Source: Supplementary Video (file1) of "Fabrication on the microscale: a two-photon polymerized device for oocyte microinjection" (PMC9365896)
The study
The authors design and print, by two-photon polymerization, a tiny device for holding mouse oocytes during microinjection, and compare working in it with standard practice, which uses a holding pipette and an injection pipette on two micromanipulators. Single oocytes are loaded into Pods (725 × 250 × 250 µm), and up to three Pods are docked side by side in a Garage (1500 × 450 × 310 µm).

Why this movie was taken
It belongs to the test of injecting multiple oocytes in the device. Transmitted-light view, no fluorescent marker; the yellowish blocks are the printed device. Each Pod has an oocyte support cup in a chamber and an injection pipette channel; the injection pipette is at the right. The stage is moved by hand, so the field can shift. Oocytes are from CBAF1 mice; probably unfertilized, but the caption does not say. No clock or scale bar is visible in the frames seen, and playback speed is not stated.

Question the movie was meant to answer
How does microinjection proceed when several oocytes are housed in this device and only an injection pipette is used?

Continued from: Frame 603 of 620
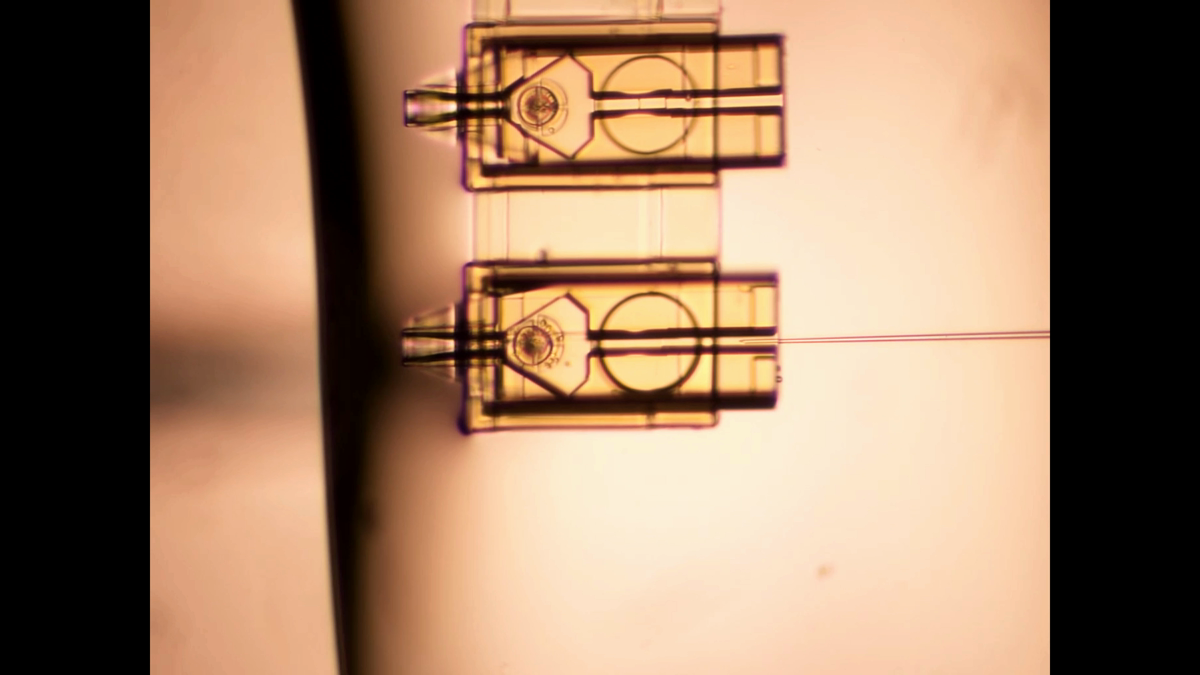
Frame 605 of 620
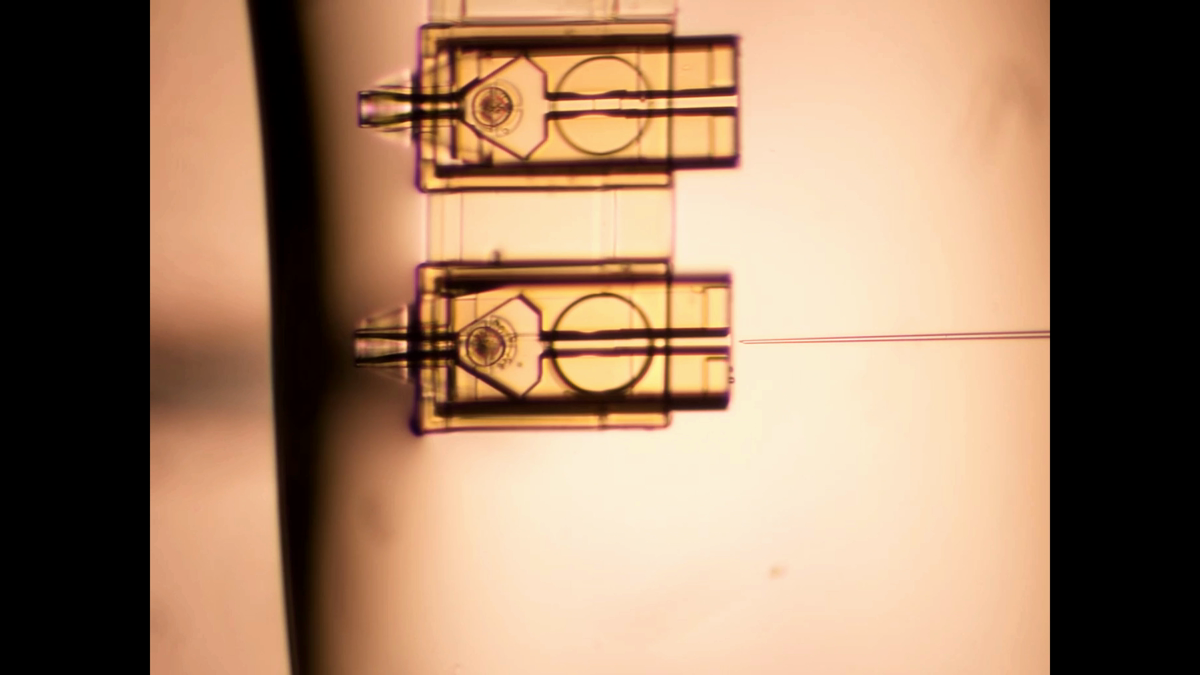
The third oocyte is now fully clear of the needle and still seated, its cytoplasm compact and its outline round. Both Pods back off together by a little over one oocyte diameter in a quick move. The almost stationary tip emerges into open medium, about six diameters from the cell, with no visible strand of zona or cytoplasm trailing from it. The oolemma was probably dented rather than pierced; if it was pierced, it has probably resealed over its cortex, and slow lysis could come later.

The oocyte still sits roughly 7 µm deeper in its cup, so the fast retreat did not reseat it, while the second oocyte keeps its place. That fits a lasting displacement by the push. The small bodies around the cell may help hold it there, or the cup wall may grip it lightly. The needle has now pushed on oocytes in all three cups and left all three channels, with no oocyte pulled from its cup.

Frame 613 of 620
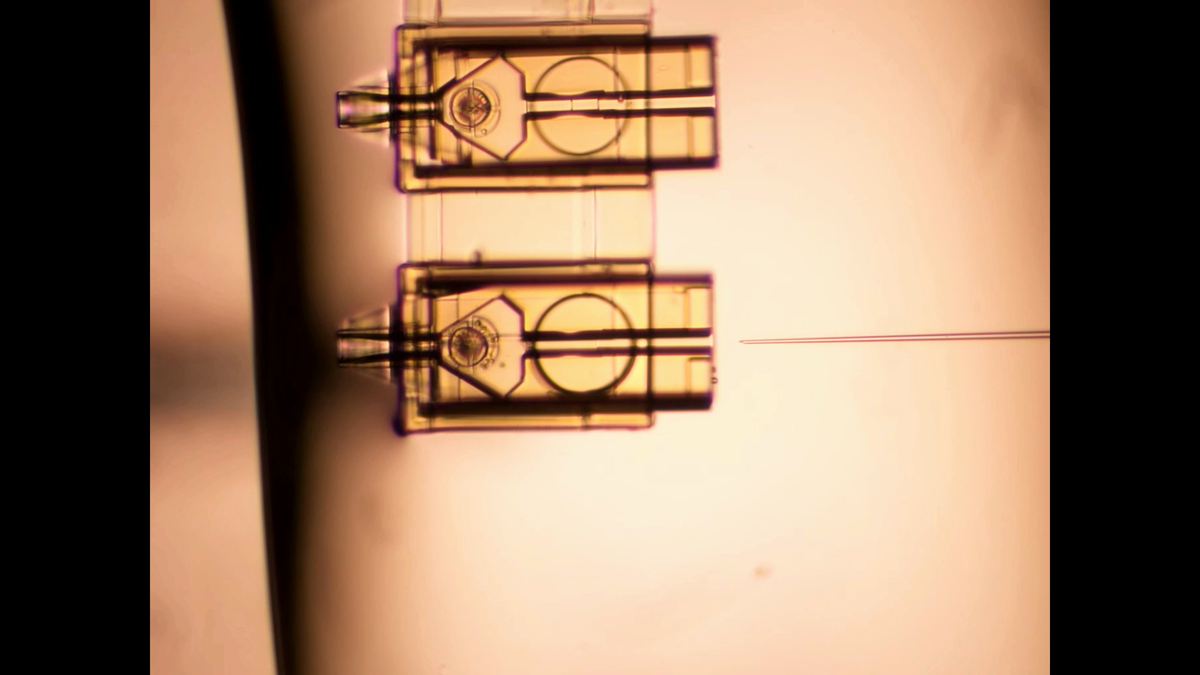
The third oocyte is now being left to recover from its push, and it keeps its seat with a round outline and compact granular cytoplasm. Both Pods drift about half an oocyte diameter farther from the nearly stationary needle, mostly early on and then almost stopping, with a slight turn shared by the dish edge. Nothing touches either cell, and the small bodies around the third largely keep their arrangement, so its zona probably feels little shear.

Neither oocyte swells, leaks or darkens, as expected if any puncture in the oolemma has resealed, or if none was made. Slow lysis would need longer observation.

The two cells differ in how they have recovered. The second has crept back to about its original place in the cup, whereas the third still sits about 7 µm deeper and is not moving back measurably. The second cell's slow return is what a viscoelastic coat or light wall friction might give; the third may be held by the bodies around it or may simply have had less time. The movie supports passive holding against a push better than successful delivery.

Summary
Each printed Pod holds one mouse oocyte, a cell bounded by an oolemma over an actin cortex and normally enclosed by a zona pellucida. The cup is meant to take the needle's push without suction. The dish carries the cells to a needle whose tip stays almost still; playback speed is unknown, so times are frame numbers.

The needle presses on each oocyte in turn. The first is contacted at about frame 171, pushed in two steps until 209 and released by 215; the tip clears the channel by 273. A sideways slide brings the second into line by 359; it is contacted at about 411, held until 423 and released by 425–427, with clearance by 451. The third is in line by 521, contacted at about 565, held until 581, released by 585 and clear by 605.

Each push drives the oocyte about 10–15 µm deeper into its cup and bends its needle-facing side, while the neighbouring oocytes stay put. Each then recoils, and none is dragged out or visibly lyses. Entry through the oolemma and delivery are not resolved. The first leaves view before 521; the second and third are followed to the end.

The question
Partly. The movie shows the workflow: three oocytes are preloaded, one needle enters and leaves each channel in turn, and a sideways slide replaces releasing and recapturing a cell (frames 273–359 and 451–521). No holding pipette appears. It also shows the cup at work: all three oocytes are held against a visible push without suction and without large rolling (frames 171–213, 411–423 and 565–581), and stay seated through withdrawal.

Injection itself is not shown. In view from above, the tip goes about 10 µm past the outline of the first oocyte, about to the outline of the second, and stays about 20 µm short of the third. Elsewhere the needle is placed a third to two thirds of the way into a mouse oocyte before delivery (PMC8446388), so indentation or shallow entry fits better here. Later work reports that an earlier printed device of this kind was used to inject fluorescent beads into mouse oocytes (PMC10894805); no beads are visible in this movie. Delivered volume and later survival remain unproven, and there is no holding-pipette comparison.

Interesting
The oocytes recover differently. The first is back in place by 273. The second is about 4 µm deeper at 441–461, about 2 µm at 521 and back by 613. The third is still about 7 µm deeper at the end. I am confident of the shifts, because untouched neighbours do not show them; the cause is a guess. Viscoelastic relaxation of the zona (PMC7979617), wall friction or attached bodies could each contribute. Longer recordings of cells pushed to equal depths would separate them.

The first two oocytes begin to slide back while the tip is still some 15–20 µm from the dark outline. A transparent zona and perivitelline space would explain this, and both vary by several micrometres between mouse oocytes (PMC4140848). Labelled zona and membrane would show whether the oolemma was dented or crossed.

Small bodies surround the third oocyte, and some move with it during the push, which suggests attachment to the zona. They could be residual cumulus cells or debris. They lie between tip and cell and may have kept the needle out. DNA staining, and a comparison with thoroughly stripped oocytes, would test this.

